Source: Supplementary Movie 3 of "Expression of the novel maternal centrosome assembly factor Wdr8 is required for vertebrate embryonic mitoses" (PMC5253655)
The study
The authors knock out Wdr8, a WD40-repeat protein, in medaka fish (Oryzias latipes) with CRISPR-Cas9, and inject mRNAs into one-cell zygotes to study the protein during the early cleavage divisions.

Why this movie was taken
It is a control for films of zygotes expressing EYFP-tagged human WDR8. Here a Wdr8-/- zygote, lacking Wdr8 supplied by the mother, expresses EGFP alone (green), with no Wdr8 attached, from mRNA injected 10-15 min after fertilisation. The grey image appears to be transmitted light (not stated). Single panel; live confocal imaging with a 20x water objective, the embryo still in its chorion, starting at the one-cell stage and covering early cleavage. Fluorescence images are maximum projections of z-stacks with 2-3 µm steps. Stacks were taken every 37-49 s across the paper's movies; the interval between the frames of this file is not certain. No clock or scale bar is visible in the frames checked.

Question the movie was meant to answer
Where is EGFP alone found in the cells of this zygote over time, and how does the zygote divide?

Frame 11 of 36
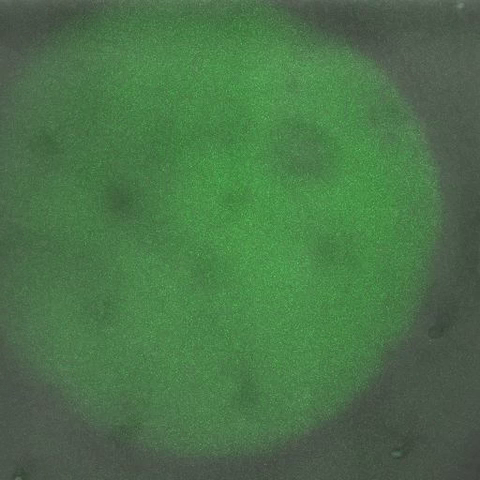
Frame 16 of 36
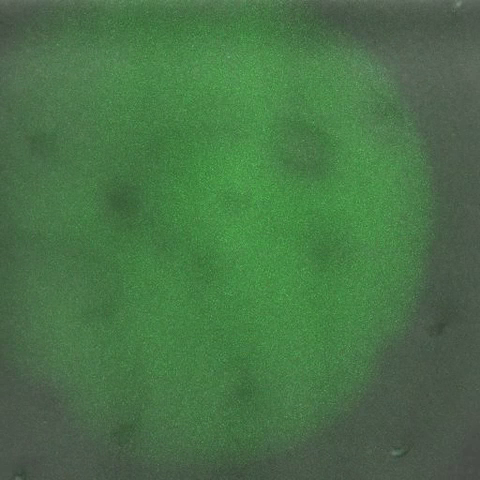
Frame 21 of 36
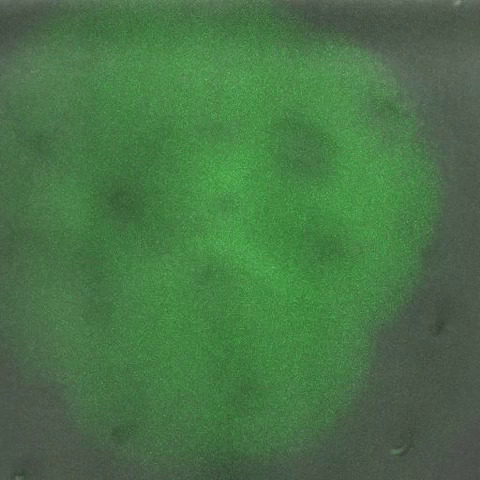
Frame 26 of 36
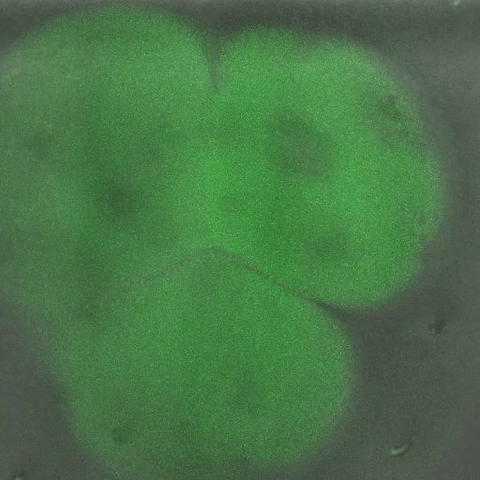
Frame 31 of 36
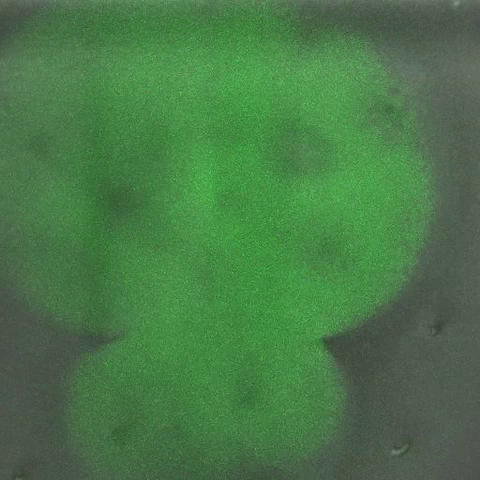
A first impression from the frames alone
The disc margin alternates between crisp and diffuse with a spacing close to that of the two furrowing bursts. Seen: the margin is crisp around frames 9-13, softer around 14-20, crisp and lobed around 22-26, soft and spread around 27-31, then crisp again at 33-36. The crisp phases lie roughly 11-12 frames apart, the same spacing as the two furrowing bursts. Established: large embryonic cells stiffen and round up, then flatten, once per cell cycle. Inference: the first crisp phase may be an earlier cortical cycle without productive cleavage, making frames 22-26 a later round with more centrosomes than normal. That would explain a three-lobed division without centrosome fragmentation. The notes mention an earlier failed division only in passing and do not use this rhythm. Refocusing, or contraction linked to meiotic exit and pronuclear stages, could look similar.

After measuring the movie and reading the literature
Undivided fish egg sharpens and softens rhythmically
In one film of a fish egg lacking maternal Wdr8, the cell edge sharpens and blurs once before any furrow appears and again around later divisions, as in two control films; whether an earlier division was missed is not shown.

What cannot be tested comes first. Whether this zygote missed an earlier division needs a nuclear or centrosome marker and true frame times, and this file has neither.

The film shows one medaka zygote without maternal Wdr8, filled with inert EGFP. The reader saw its outline sharpen and blur, and that is real. Edge slope peaks at frame 12, dips at about 17, peaks at 25, dips at 28 and climbs to the end. The grey image shows a right-hand rim at about 10-14 and 21-27. A fixed mark near the chorion does not blur when the cell does, so refocusing does not explain the dips. The mark does sharpen with the cell over frames 1-9, so the first rise is confounded. Some measurements disagree: the raw right-hand gradient has no second dip, the grey rim has no third phase, and the top edge could not be followed.

The rescue movie supplies a clock. There the edge is crispest when each cell has two separated poles and softens as they enlarge and disperse; furrows follow. Over three embryos, a sharpness minimum precedes 6 of 6 furrow rounds by 1-6 frames. A fourth movie, already multicellular, shows no clear cycle. The link to the cell cycle is timing; cortical tension as the cause is inferred from large eggs elsewhere.

This changes the reader's interpretation. Frames 9-13 have the phase of rounding before the three-lobed division, not of a missed cleavage. No notch forms then, although the same measurement finds later furrows. A missed mitotic exit would fall at frames 1-6, the least reliable part.

Timing keeps the idea alive: filming precedes the first furrow by about 1.7 cycles here, against 1.1 in wild type and 0.6 in rescue. But this is one embryo against two, and the paper's own time stamps for Movies 1 and 4 imply cycles of about 90 and 45 min, not 36. The paper also scored no first-cycle failure in 10 of 10 null x null clutches. A tripolar first division would be exceptional too. I put a missed first cycle at about 0.4.

The paper notes cytokinesis failure in this movie and says failed zygotes keep cycling; I found no mention of the margin rhythm. Cell-cycle-timed shape change in large eggs is known, and abnormal medaka embryos keep dividing. What remains new is small: a marker-free readout in three medaka embryos, and an untested suspicion about one.

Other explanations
1. The three-lobed division is first cleavage; frames 9-13 are its own premitotic rounding. For: same phase as control cycles; no earlier notch; 0 first-cycle failures in 10 null x null clutches. Against: start-time argument; paper reports normal bipolar first mitosis, so a tripolar first division would also be an exception. About 0.5.
2. Refocus, settling or encoding. For: the mark sharpens with the disc over frames 1-9, blocky frames 1-3, bubble drifting out. Against: the mark stays sharp while the margin softens at 15-20 and 27-29. About 0.1 for the whole rhythm, about 0.5 as a contributor to the first rise.
3. Meiotic exit or pronuclear stages. Against: pronuclear fusion at about 40 min and first metaphase at 50 min after fertilisation, fluorescence checked later; this also relies on the uncertain clock. About 0.05.
4. Lobing alone sharpens the edge. Against: the first peak has no lobes and the dip at frame 28 is strongly lobed. It may explain the upward trend and part of the later rises.

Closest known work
Nearest opened: PMC5636809, which describes cortical relaxation at M-phase entry and contraction at exit in large eggs and cites Hara 1980, a cytoplasmic clock with the division period in Xenopus eggs. Same: cell-cycle-timed shape change. Differs: starfish and amphibian; here the edge softens around mitotic exit.
PMC10834446 (opened): medaka cycles of about 36 then 30 min at 24-25 C; abnormal embryos keep cycling. No margin rhythm in passages read.
PMC3131289 (opened): medaka boundaries diffuse at 1-2 cells, sharp at 4. No rhythm in passages read.
PMC2686166 (opened): in zebrafish cei;fue double mutants centrosomes keep duplicating while furrow initiation is abolished.
PMC8982894 (abstract only): periodic cortical waves in mouse embryos.
The zebrafish Sas-6 (cellular atoll) paper cited by the source was not found or opened.
Left as new: only the marker-free edge-sharpness readout in medaka zygotes (3 embryos), and a possible, untested missed first cleavage in one of them.

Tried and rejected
- Notch depth for an aborted furrow in frames 9-16: nothing above baseline; the same measure finds the real furrows from frame 20. An indentation seen by eye at lower right in frames 11-16 was dropped for this reason.
- High-pass GFP for an early furrow-plane streak: clear at 20-23, nothing convincing at 7-13.
- Registration of a lower-right mark: unusable in frames 1-6; later drift about 1-2 px or less at sampled frames.
- Controls as a negative for an early crisp phase: wild-type slopes at frames 1-12 are 0.030-0.037, noisy and not lower than its later first peak of 0.030, so not a clean negative.
- Movie 4: peaks near 6, 11, 24 and 31, no clear cycle.
- Absolute timing: the paper's stamps for Movies 1 and 4 imply different cycle lengths, so no single frame interval could be assigned to this file.

